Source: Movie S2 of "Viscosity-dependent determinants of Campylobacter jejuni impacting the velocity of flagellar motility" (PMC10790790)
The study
The authors grow C. jejuni strain 81-176, a bacterium with a single flagellum at each pole, and mutants derived from it in liquid media of different viscosities, film individual cells and measure how they swim.

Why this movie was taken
It shows the wild-type strain in a high-viscosity medium, as part of the basic description of wild-type motility across viscosities. From the text, cells were grown about 24 h as a standing culture at 37°C in low oxygen in Mueller-Hinton broth thickened with methylcellulose to 40 centipoise (broth alone is 1 centipoise), diluted in medium of the same viscosity, and placed on a slide under a coverslip. Imaging is dark-field with a 100x objective: no fluorescent marker is used, and objects that scatter light appear bright on a dark background. Single panel, with black borders left and right. No clock or scale bar is visible in the frames supplied; frame interval and pixel size are not stated.

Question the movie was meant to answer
How do individual wild-type cells move in this high-viscosity medium, and how much does movement vary between cells?

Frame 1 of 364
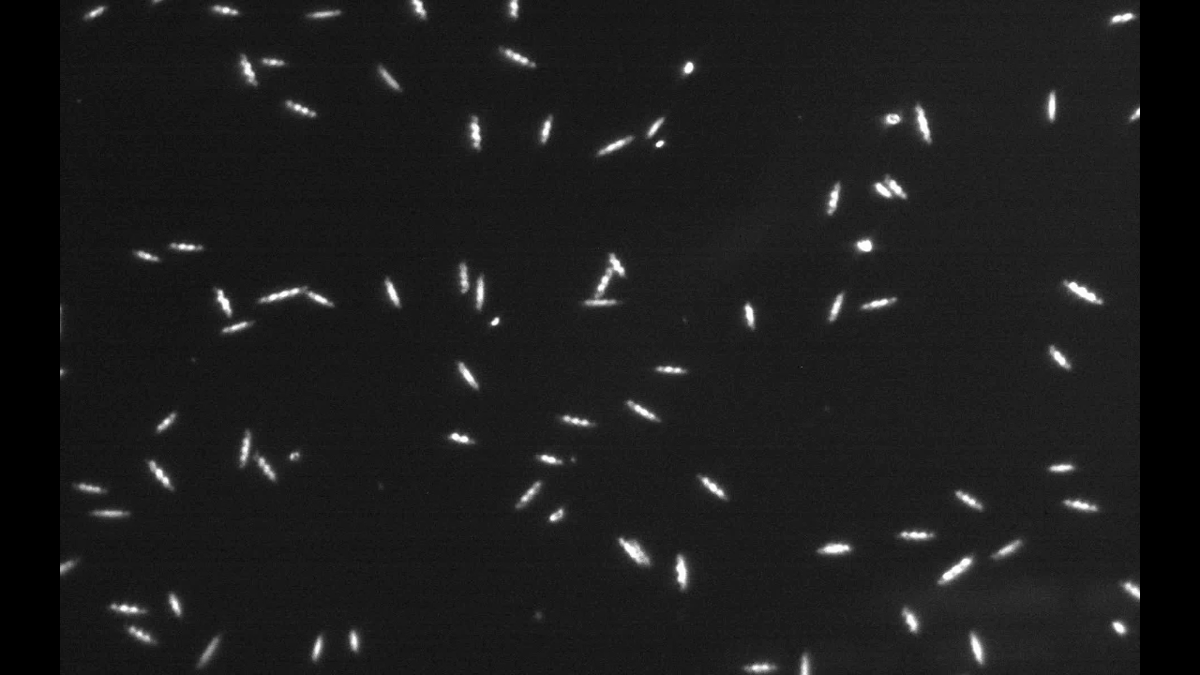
These are wild-type *Campylobacter jejuni* cells, each a short helical body that normally carries one flagellum at each pole. In other work, proton-motive force drives the polar motors through unusually wide stator rings that give high torque. The two flagella share the work: the trailing filament pushes from behind while the leading one wraps back around the body, so both thrust in the same direction, and a change of motor rotation swaps their roles and reverses the cell. The helical body is thought to help with wrapping and unwrapping and, as it counter-rotates, to add some corkscrew thrust. At 40 centipoise drag on body and filaments is high and inertia negligible, so a cell advances only while its motors turn; the movie tests how well individuals do this and how much they differ.

At this moment the cells are dispersed, mostly single, and point in many directions, with no shared alignment to suggest flow. Many bodies scatter light as a row of beads, as expected where successive helical turns pass through focus. A few compact or ring-like profiles are probably cells tipped end-on or coccoid forms, and some touching cells could be dividing or simply neighbours. The flagella are not resolved, and one frame cannot show which cells are swimming.

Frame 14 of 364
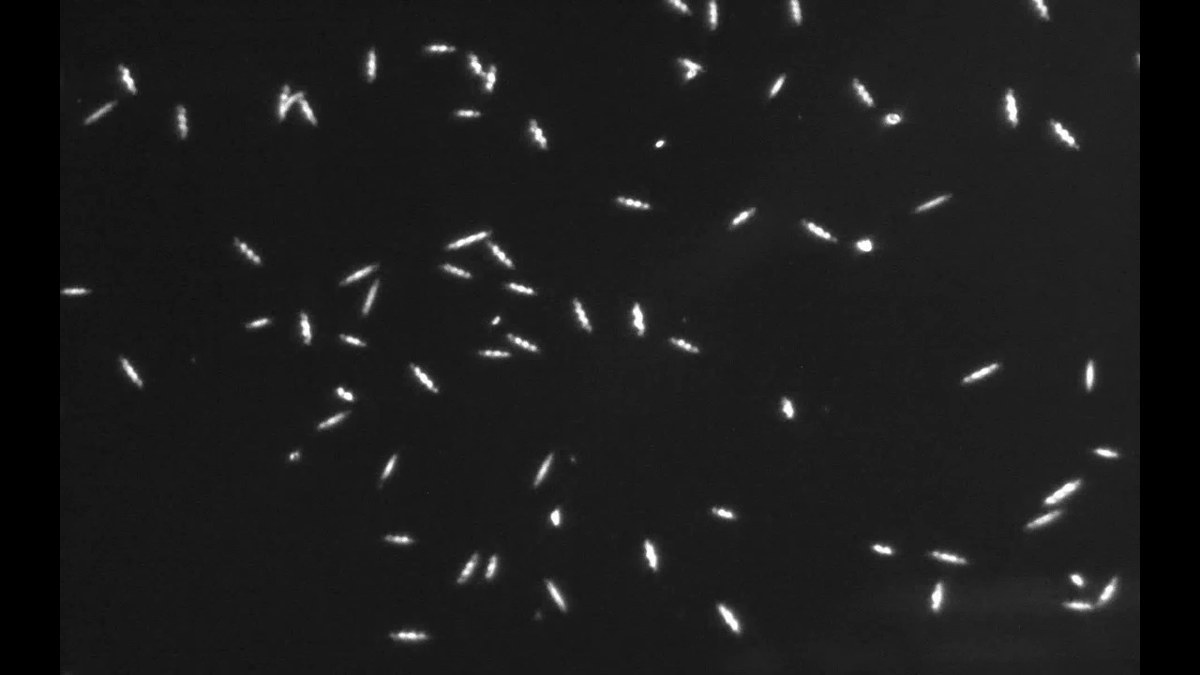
Nearly all the elongated wild-type cells are swimming, so their motors deliver enough torque to move the bodies through 40 centipoise medium. Cells travel roughly along their own long axes and in many directions, which rules out flow; a typical swimmer covers about nine body lengths on a nearly straight track, and the fastest tenth go about twice as far as the slowest tenth. Step size between frames rises and falls together in cells heading different ways, so it reflects frame timing rather than motors pausing.

Such steady runs fit opposed flagella pushing together, with the leading one wrapped, though the filaments remain unseen. One isolated rod below and to the left of the bright compact cell breaks the pattern. After a steady run it shortens, stops and takes its first small step back, so its flagella are probably exchanging lead and trailing roles. Cells that meet overlap briefly and separate, so most of the earlier touching pairs were passing neighbours, not dividing cells.

A small minority, including the ring-like cell and several compact ones, stay in place; one changes orientation without travelling. These may be coccoid, stuck to the glass or have inactive motors. At least one compact profile does move, so shape alone does not predict motility.

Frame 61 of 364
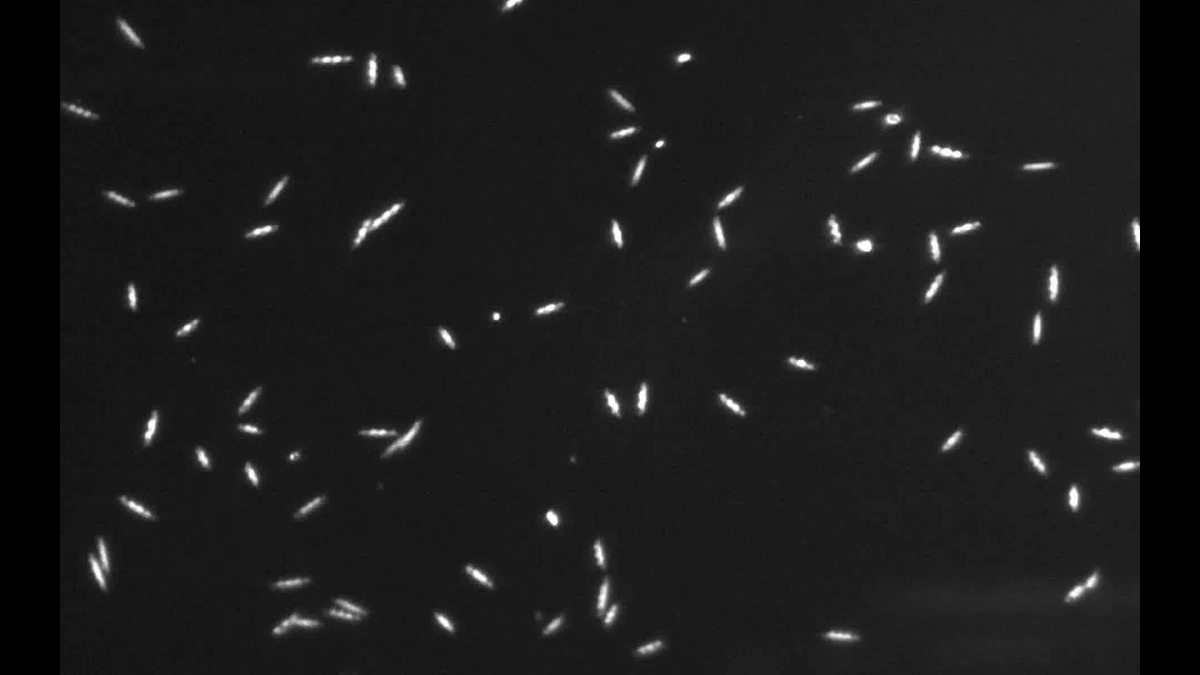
Swimming remains the default state: the wild-type motors keep working through this interval, and almost every elongated cell has left its earlier position. A typical swimmer advances about 0.7 body length per frame, and the fastest tenth again move about twice as fast as the slowest tenth. The rod that had just turned back near the bright compact cell keeps going the new way for more than three lengths, so that was a real reversal. A long rod near the left edge also runs up its axis, stops around frame 38 and backs out by about one length with no neighbour near it. Most other cells hold course, so switching is rare here. Touching groups form and dissolve, with no lasting clumps, so these are chance encounters rather than aggregation.

The non-travelling cells differ among themselves. The ring-like cell and the bright compact cell hold their places, and swimmers pass close to one small spot without dislodging it, so it is probably stuck to the glass or is debris. The ring keeps its shape, favouring a curled or coccoid cell over one briefly tipped end-on. *C. jejuni* is known to become coccoid as cultures age. By contrast, the compact cell near the top circles steadily in one direction, completing at least three turns on a circle about half a body length wide. This is most likely a cell tethered at one end and spun by a working motor, so failure to travel does not mean failure to rotate.

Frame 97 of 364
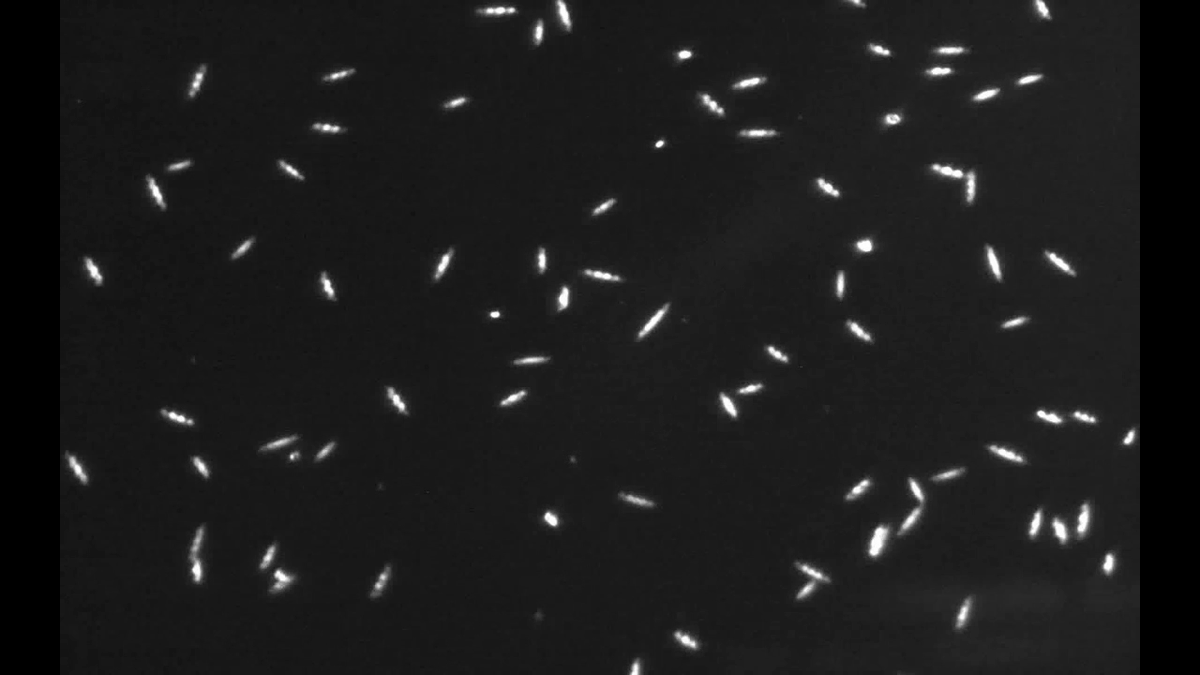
The wild-type population keeps swimming with no large change of state. Elongated cells continually replace one another across the field, slightly more of them are in view, and their headings remain mixed, so motor output is sustained with no sign of collective drift. The spread in speed stays about twofold. Bodies still show their beaded helical turns while travelling, so the helix that may assist propulsion persists. Most cells hold direction, but two rods to the right of the bright compact cell run in, turn and back out, around frames 68 and 94. The second has no neighbour touching it, so a motor switch is the likely cause.

The non-swimmers are the informative cells. The ring-like cell and the bright compact cell below it hold position even as swimmers come right alongside the compact one, which suggests attachment to the glass. The compact cell near the top keeps circling the same way, about three turns in this interval, and never steps backward round its circle. Random jostling on a tether would go both ways, so its motor is very probably turning. Some of the non-travelling minority is therefore held by adhesion rather than by motor failure.

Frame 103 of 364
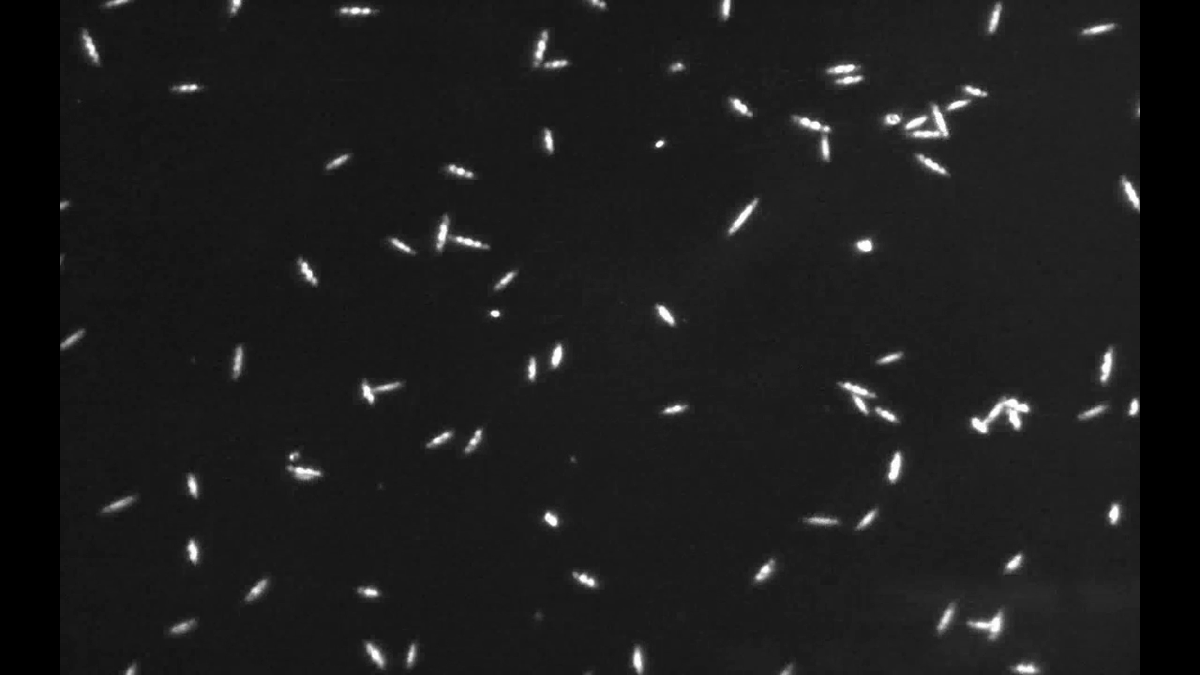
The swimmers hold mostly steady, nearly straight runs, and individuals can be followed easily over this short interval. Eight cells around the two immobile cells on the right each travel along their own long axis for about three to four and a half body lengths without reversing, and their net distances differ by only about 1.3-fold. That group is unusually uniform: across the whole field the fastest tenth of swimmers go more than two and a half times as far as the slowest. The longest of the eight is among the slower, but so is one short cell, so length alone does not set speed.

Elsewhere two rods do turn back. One left of centre and one near the lower right each run down their axis until about frame 100, then back up along nearly the same line, first touching a neighbour only after the turn. A motor switch that swaps lead and trailing flagella fits this.

Two swimmers heading in opposite directions cross and continue on course, and another passes close beside the bright compact cell without moving it. Several cells now overlap in a tangle on the right; given the earlier separations, this is probably another chance encounter. The ring-like and bright compact cells stay put, while the one near the top completes another half turn of its circle. Variation therefore lies both in speed among swimmers and between travelling and held cells.

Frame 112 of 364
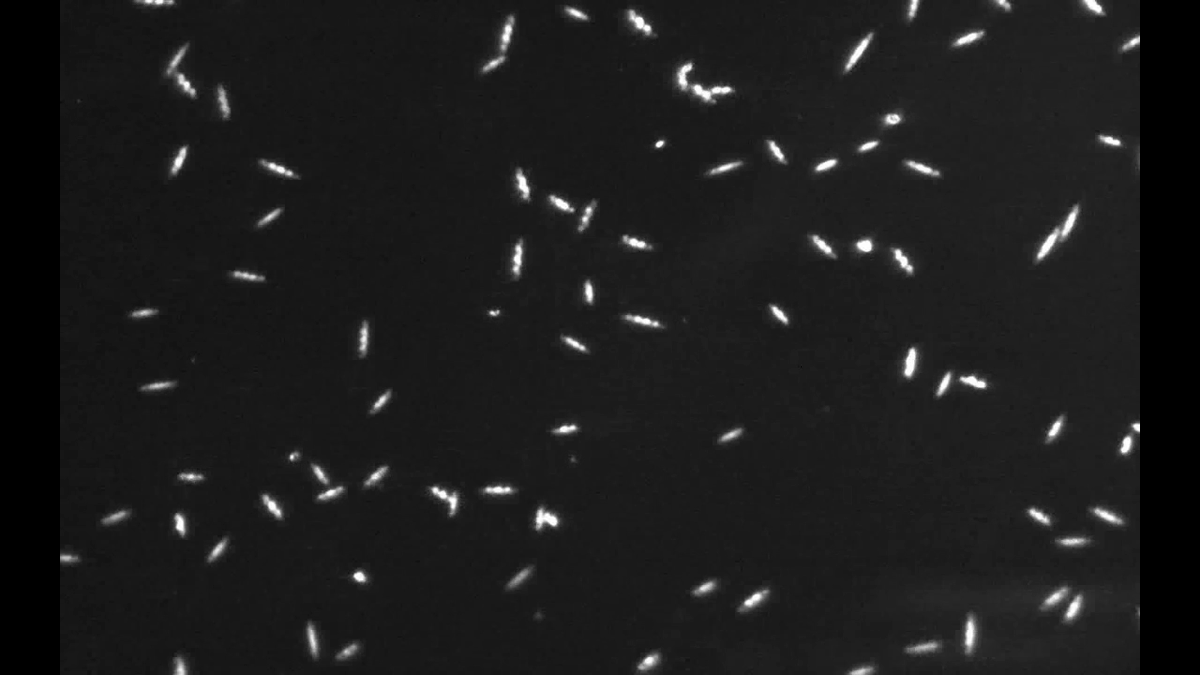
The swimmers show a wide spread in speed. The tangle on the right comes apart into separate cells, which confirms a chance encounter. Two of them run side by side for at least five body lengths and end up flanking the bright compact cell, which stays put. A third, of similar length, creeps steadily along its own axis for little more than one body length over the same stretch, while the fastest swimmers cover seven or more. Others nearby fall in between.

The slow cell advances whenever its neighbours do, so it is not stopping and starting. It probably has weaker net thrust, from lower motor torque or from flagella that are not pushing together effectively, although drag near the glass or swimming at a tilt could also shorten its visible track. Most cells keep their direction, and two opposed swimmers pass alongside each other without turning. One rod far to the left does reverse: it runs more than two lengths along its axis, shortens around frame 109 and backs up about one length with nothing touching it, which fits a motor switch. The ring-like cell remains immobile.

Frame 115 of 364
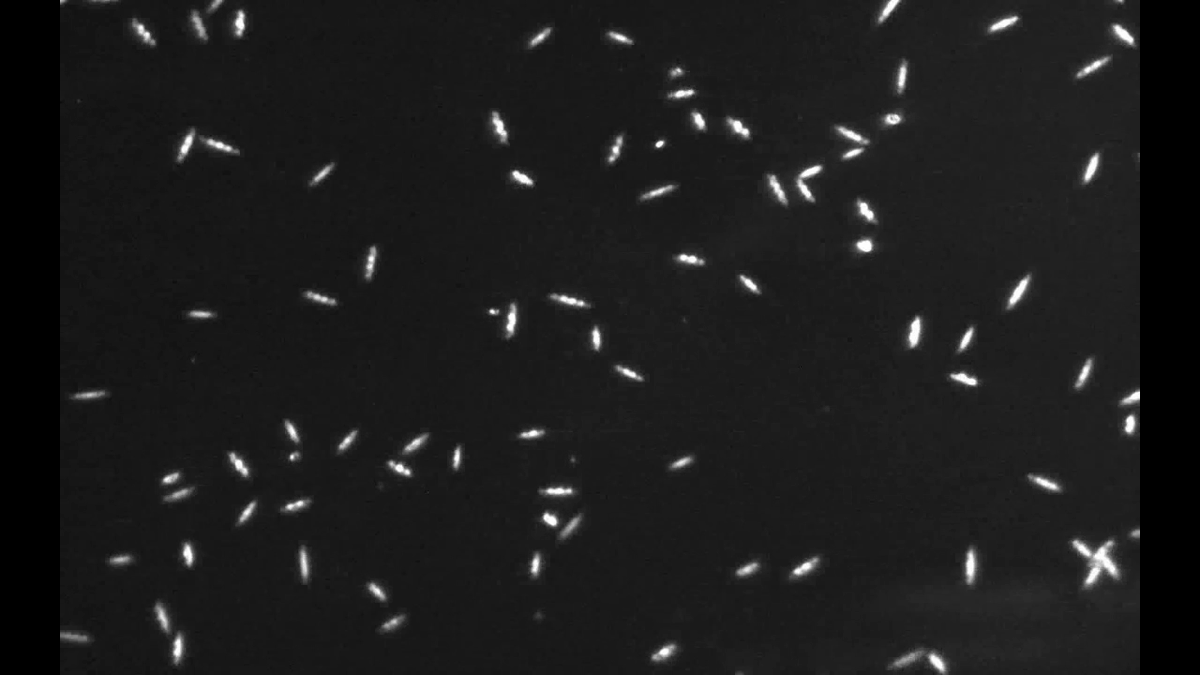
Wild-type swimmers keep running along their own axes, and the speed spread persists. Many move about two body lengths, while one beaded cell right of centre creeps only about a third of a length, even after a faster neighbour crosses its path and pulls away. Two cells below the ring-like cell also make less than one length, so slow swimming is not confined to one individual. Weak or poorly coordinated flagellar thrust, or drag near the glass, could explain this. At upper left, one beaded rod stops its downward run and backs up by most of a length before a neighbour comes to touch its side, probably a reversal.

One compact cell at lower left stays in place at first, then appears elongated about a body length away, probably because an end-on cell tipped into the focal plane. Some compact profiles may therefore be motile rods seen end-on, though swimmers pass other compact cells and the ring-like cell without moving them. The tangle at the top separates, leaving a small compact body behind, while several swimmers converge at lower right, probably by chance.

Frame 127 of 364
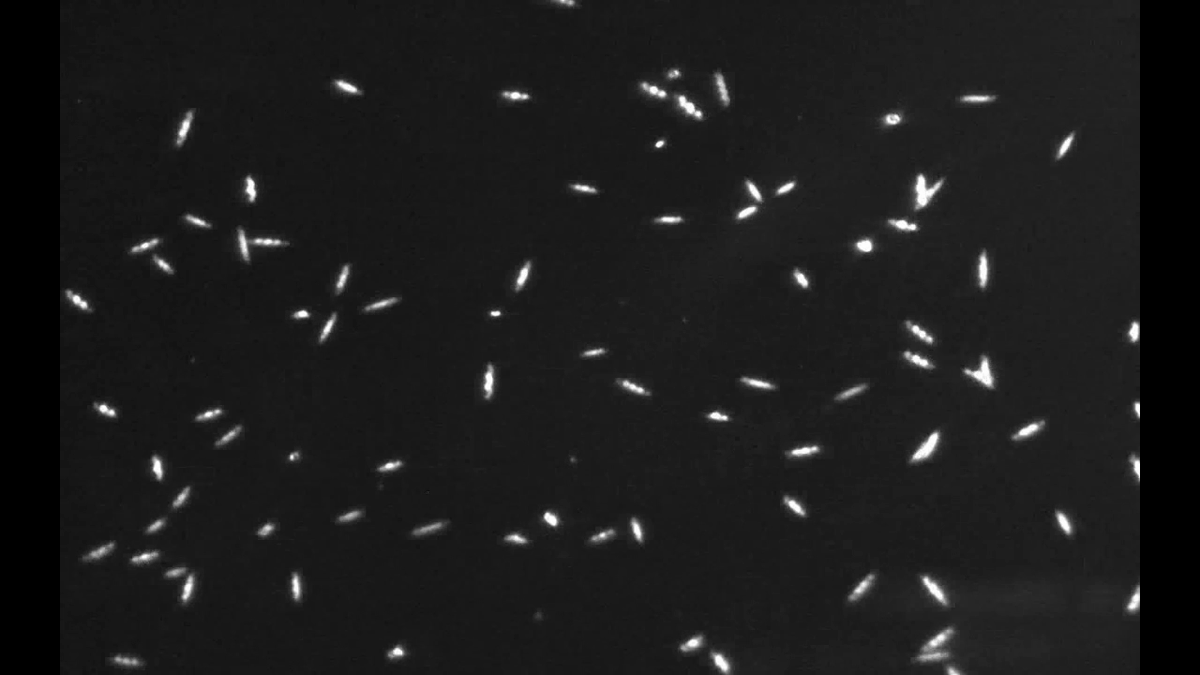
Several wild-type cells reverse in this interval, and one is the slow beaded cell well below the bright compact cell that has been creeping for two intervals. It advances about one more body length, then returns past its starting point at nearly double its former pace, keeping nearly the same orientation. Backing up without turning around fits a switch in motor rotation that exchanges the lead and trailing roles of its flagella, though neither filament is visible. Other swimmers overlap it during the change, so contact could have contributed. Overlap is not required: left of centre, an isolated rod runs more than three lengths, shortens at about frame 121 and backs out along the same line. At upper left another beaded rod, with no neighbour touching it, descends about two lengths and turns back at about frame 125. Small net movement can therefore hide travel both ways, and reversals may explain some slow cells as well as weak thrust.

Most neighbours hold their direction. The fastest I can follow covers seven to eight lengths, another four to five, about a twofold spread, and two opposed swimmers cross without turning. The cells converging at lower right have dispersed, confirming a chance encounter. The ring-like and bright compact cells remain fixed.

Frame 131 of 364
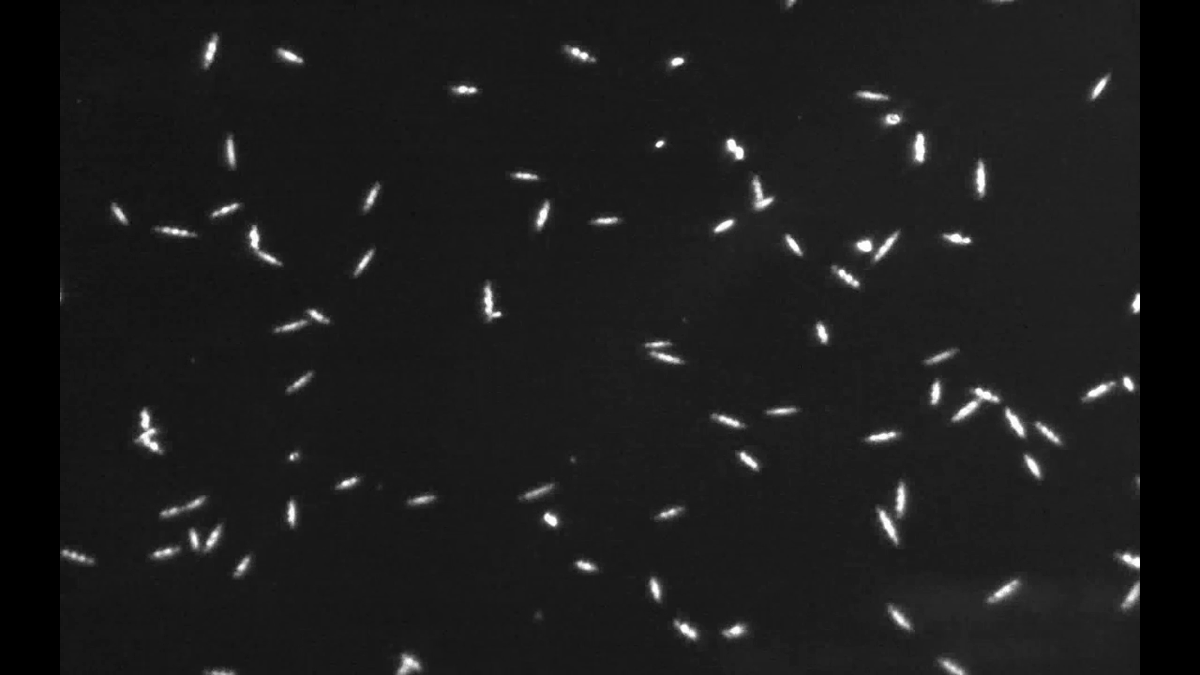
Each wild-type cell sets its own speed and direction, and local surroundings explain little of the difference. Left of the bright compact cell, two short swimmers in line advance only about 1.2 body lengths, while a third slips through the gap between them and covers nearly three. All share essentially the same patch of medium, so the roughly 2.4-fold difference points to thrust, to how the flagella work together, or to height above the glass. Below, two neighbouring beaded cells lying almost parallel swim in opposite directions, each for over two lengths, as expected if either pole can lead. Everything stops together for one frame step, which is timing, not motors pausing.

A slow rod at lower left backs up by about one length along its own axis, probably a reversal; other cells keep their heading. One swimmer passes just above the ring-like cell, and another runs onto a small compact cell left of centre; neither is displaced. After touching a neighbour near the top, one beaded cell stalls and looks shorter, probably tilting out of the focal plane, so contact may briefly deflect swimmers.

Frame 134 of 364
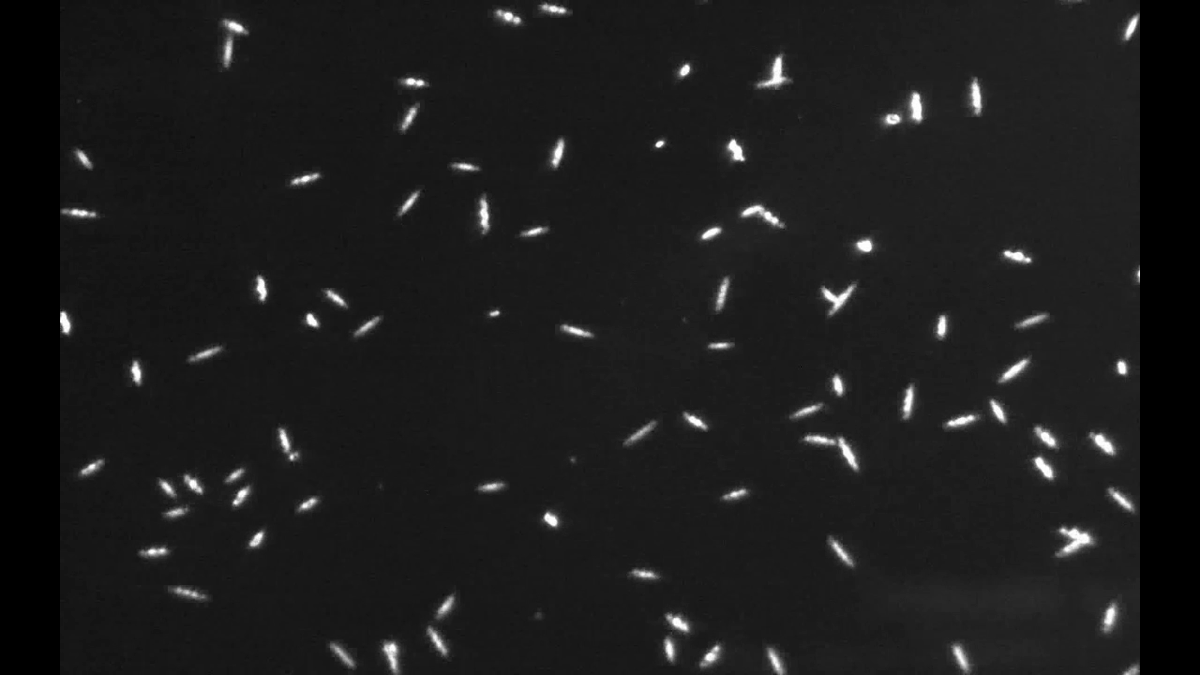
Wild-type cells sustain thrust but differ in how well they turn it into travel. Two nearly parallel neighbours swim the same way past the ring-like cell: the closer covers just over one body length, the farther about two. Sharing direction and medium, they probably differ in net thrust or in drag near the glass. I see no clear reversal.

The knot on the right opens as its members continue along their own axes, several one way and another between them the opposite way. A new overlap at lower right forms from two converging swimmers, so crowding again comes from crossing paths.

The swimmer that ran onto the small compact cell left of centre pulls away about two lengths and leaves it in place, which favours attachment. Farther left, a short rod barely travels and becomes compact after a neighbour leaves; if it is the same cell, it has probably tilted out of the focal plane. Some apparent non-travel may therefore be tilting rather than failed motors.

